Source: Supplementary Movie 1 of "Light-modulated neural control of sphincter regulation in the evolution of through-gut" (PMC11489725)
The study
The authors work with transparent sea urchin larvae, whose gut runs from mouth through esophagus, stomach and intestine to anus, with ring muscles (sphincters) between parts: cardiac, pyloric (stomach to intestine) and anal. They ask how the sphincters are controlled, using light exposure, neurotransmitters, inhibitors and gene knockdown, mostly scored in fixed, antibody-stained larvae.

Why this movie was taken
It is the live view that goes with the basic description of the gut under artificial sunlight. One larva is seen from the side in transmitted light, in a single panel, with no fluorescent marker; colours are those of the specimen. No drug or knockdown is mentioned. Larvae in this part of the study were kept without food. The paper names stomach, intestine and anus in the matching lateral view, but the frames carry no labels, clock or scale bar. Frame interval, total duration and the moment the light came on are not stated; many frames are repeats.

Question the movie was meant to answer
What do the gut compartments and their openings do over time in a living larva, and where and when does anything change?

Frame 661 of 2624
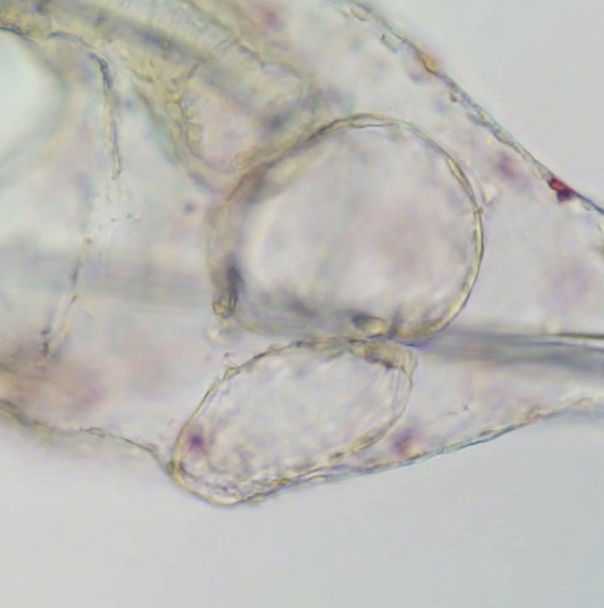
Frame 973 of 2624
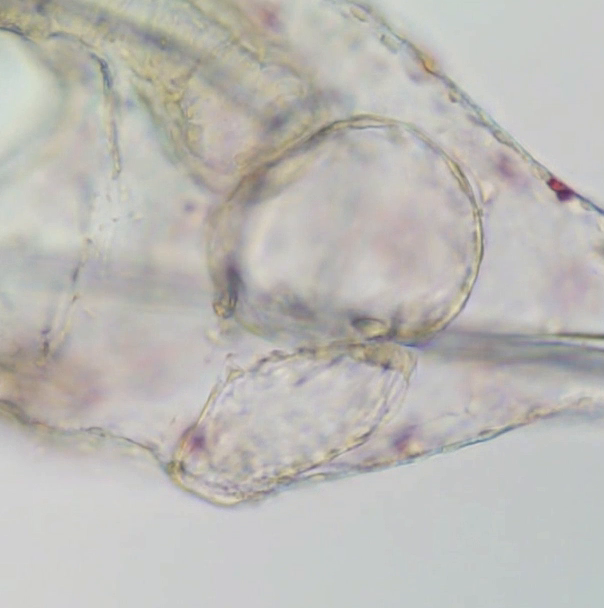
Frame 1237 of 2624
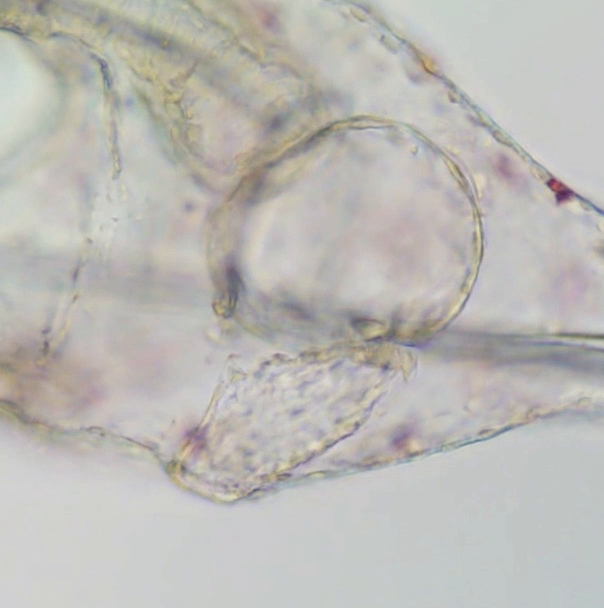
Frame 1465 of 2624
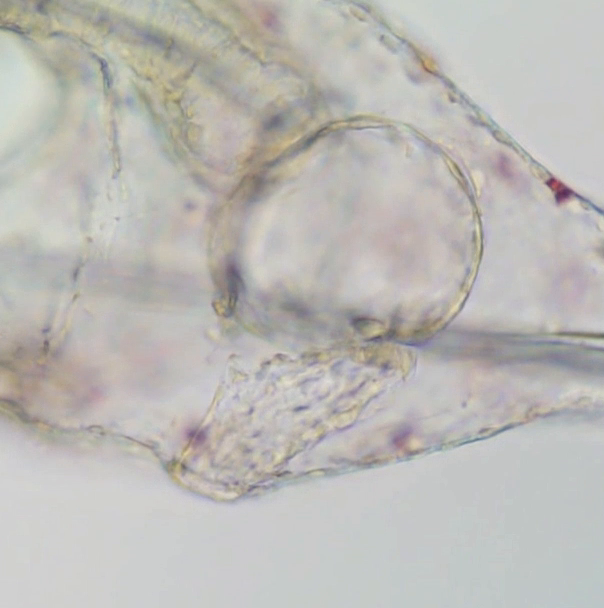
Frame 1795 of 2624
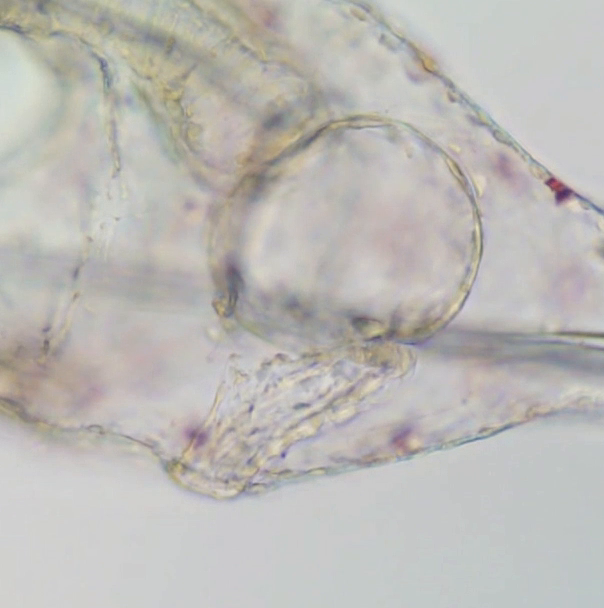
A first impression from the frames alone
The body cavity appears to gain most of the space the intestine loses, so fluid may cross the gut wall. Seen: the intestine narrows to about 60% of its starting mid-length width. A clear space opens between its retreating wall and the epidermis. The epidermis near the anus flattens only slightly, the stomach keeps its size, and no anal gap or outflow is resolved. Inference: if body volume is nearly constant, intestinal fluid passing into the body cavity would explain both changes without an open anus. If fluid leaves through the anus instead, the skeleton-supported body cavity must draw in replacement water or the body must thin out of plane. The notes mention absorption only briefly and do not set it against the body-volume balance. The paper's reading of an opening anus remains the leading explanation.

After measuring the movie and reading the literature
Body outline shrinks late as larval intestine empties
In the one sea urchin larva filmed, the intestine narrows to under 60% of its width and the visible body outline then pulls slightly inward, with a delay, which fits fluid leaving the body better than fluid soaking into the body cavity, although no outflow can be seen.

This is one larva, one collapse and one optical plane. The tests that would settle the question (luminal dye, 3D volumes, a face view of the anus) cannot be run on it.

The collapse is real. Mid-length intestinal width holds at 139.5 px until about frame 500, then falls smoothly to 82.5 px by frame 2201, far beyond the 0.2 px noise. The stomach-side wall moves first, the epidermal side follows, and a clear wedge of body cavity opens behind it. The stomach edges move 2 px or less.

The claim that the epidermis barely moves needs correction. By frame 2201 all 9 lower-wall sites lie inward by 3.5-11 px and all 5 left sites by 3.75-5.75 px. All 5 upper-right sites are inward too, but by under 2 px, no more than the stomach edges, so I give them little weight. In the image plane the lower outline gives up about 35% of the area the intestine loses; the cavity gains the other 65%. 'Most of the space' is right for areas.

Areas are not volumes. A few pixels of retreat over a broad body wall can equal a large change in a narrow sac. With circular sections the intestine loses about 15 pL; the lower wall alone could supply 21-93% of that for assumed depths of 30-136 um. Body volume therefore need not be constant, and the argument for fluid crossing the gut wall loses its main support. This shows possibility, not a balanced budget.

Several results count against a tidy account. The body wall lags: at frame 1251 the volume estimate has completed 70% of its fall, the lower wall 54% and the left wall 44%; the rates match best with 140-220 frames' delay. The anal bulge first moves outward by about 2 px. Lower-edge sharpness drops about 15%. Two twitches return the outline almost to the start or beyond it with gut width unchanged, so the outline is a poor gauge of volume. Some fluid may be held in the body cavity for a while, or the body may bulge out of view.

No anal gap or jet is resolved, but clear fluid would not show. The paper prints this larva as 'Close' and 'Open', concedes that contraction is indirect evidence, and supports anal opening with fixed larvae and excrement counts. Figures 2-6 add nothing on body volume. The nearest other work proposes transfer from body cavity into gut, in adults.

Verdict: probably ordinary emptying through the anus (75%); absorption as main route about 8%.

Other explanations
1. Fluid crosses the gut wall into the body cavity as the main route (the finding), about 8%. For: in-plane cavity gain, no visible outflow, lag of the body wall. Against: the lower and left outline eventually retreats at 14 of 14 sites. My rough estimate (about 15 pL over about 4,800 um2 in about 30 s; duration from Fig. 1a, frame interval unknown) needs about 0.1 um/s, high but not impossible. Untested: needs dye.

2. Shape change without volume loss (intestine flattens or widens in z, or body wall bulges out of plane), about 9%. For: one plane, the lag, the twitches. Against: crumpled wall and retreat along the whole lower side. Untested: needs 3D.

3. Backflow into the stomach, about 4%. Against: stomach edges show no lasting outward shift. Out-of-plane stomach expansion is untested.

4. Tilt, defocus or drift makes the outline retreat, about 4%. For: lower edge loses 15% sharpness; upper-right shift equals stomach-edge shift. Against: stomach centre moves under 0.5 px in x; rod, stomach and upper-right sharpness stay within 7% of start; retreat of several px follows the collapse. This could not explain the intestinal narrowing itself.

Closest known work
Nearest: PMC11489725 (opened), the source paper: same larva, same collapse, attributed to anal opening. Left over after it: the time course of narrowing and the small, delayed body-wall retreat, which are measurements, not a new mechanism.
- PMC8022552 (opened by keyword passages): same group and species, light-driven pyloric opening; no intestinal collapse or fluid balance in those passages.
- PMC12113024 (opened by keyword passages): in adult urchins fluorescein injected into the body cavity leaves by the anus, and transfer of fluid into the intestinal lumen is proposed: opposite direction, adult. It also describes the larval coelom, pore canal and hydropore as a possible outlet for body-cavity fluid.
- Searches 14, 15, 16, 23, 24, 25 returned no paper on live volume balance of the larval intestine.

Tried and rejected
- 'Retreat exactly in step' (my first draft, r = -0.995 between two monotonic trends): withdrawn after the rate and lag test.
- 'Opposite walls approach, so the body shrinks on three sides': narrowed to lower and left sides, because the upper-right shift equals stomach-edge shifts.
- Gradient-threshold silhouette jumped to internal edges; replaced.
- Minimum-cost ridge track jumped between walls; replaced by a corridor-limited track checked on the kymograph.
- Background activity outside the anus: no change, but no visible-flow positive control, so not counted.
- One stomach value (bottom right, frame 2201, +8 px) is a mistrack and was ignored. Lower-wall sites x=240 and 270 have lower match quality (0.92, 0.82) than the others (0.87-0.99) or similar, so their sizes are less certain.

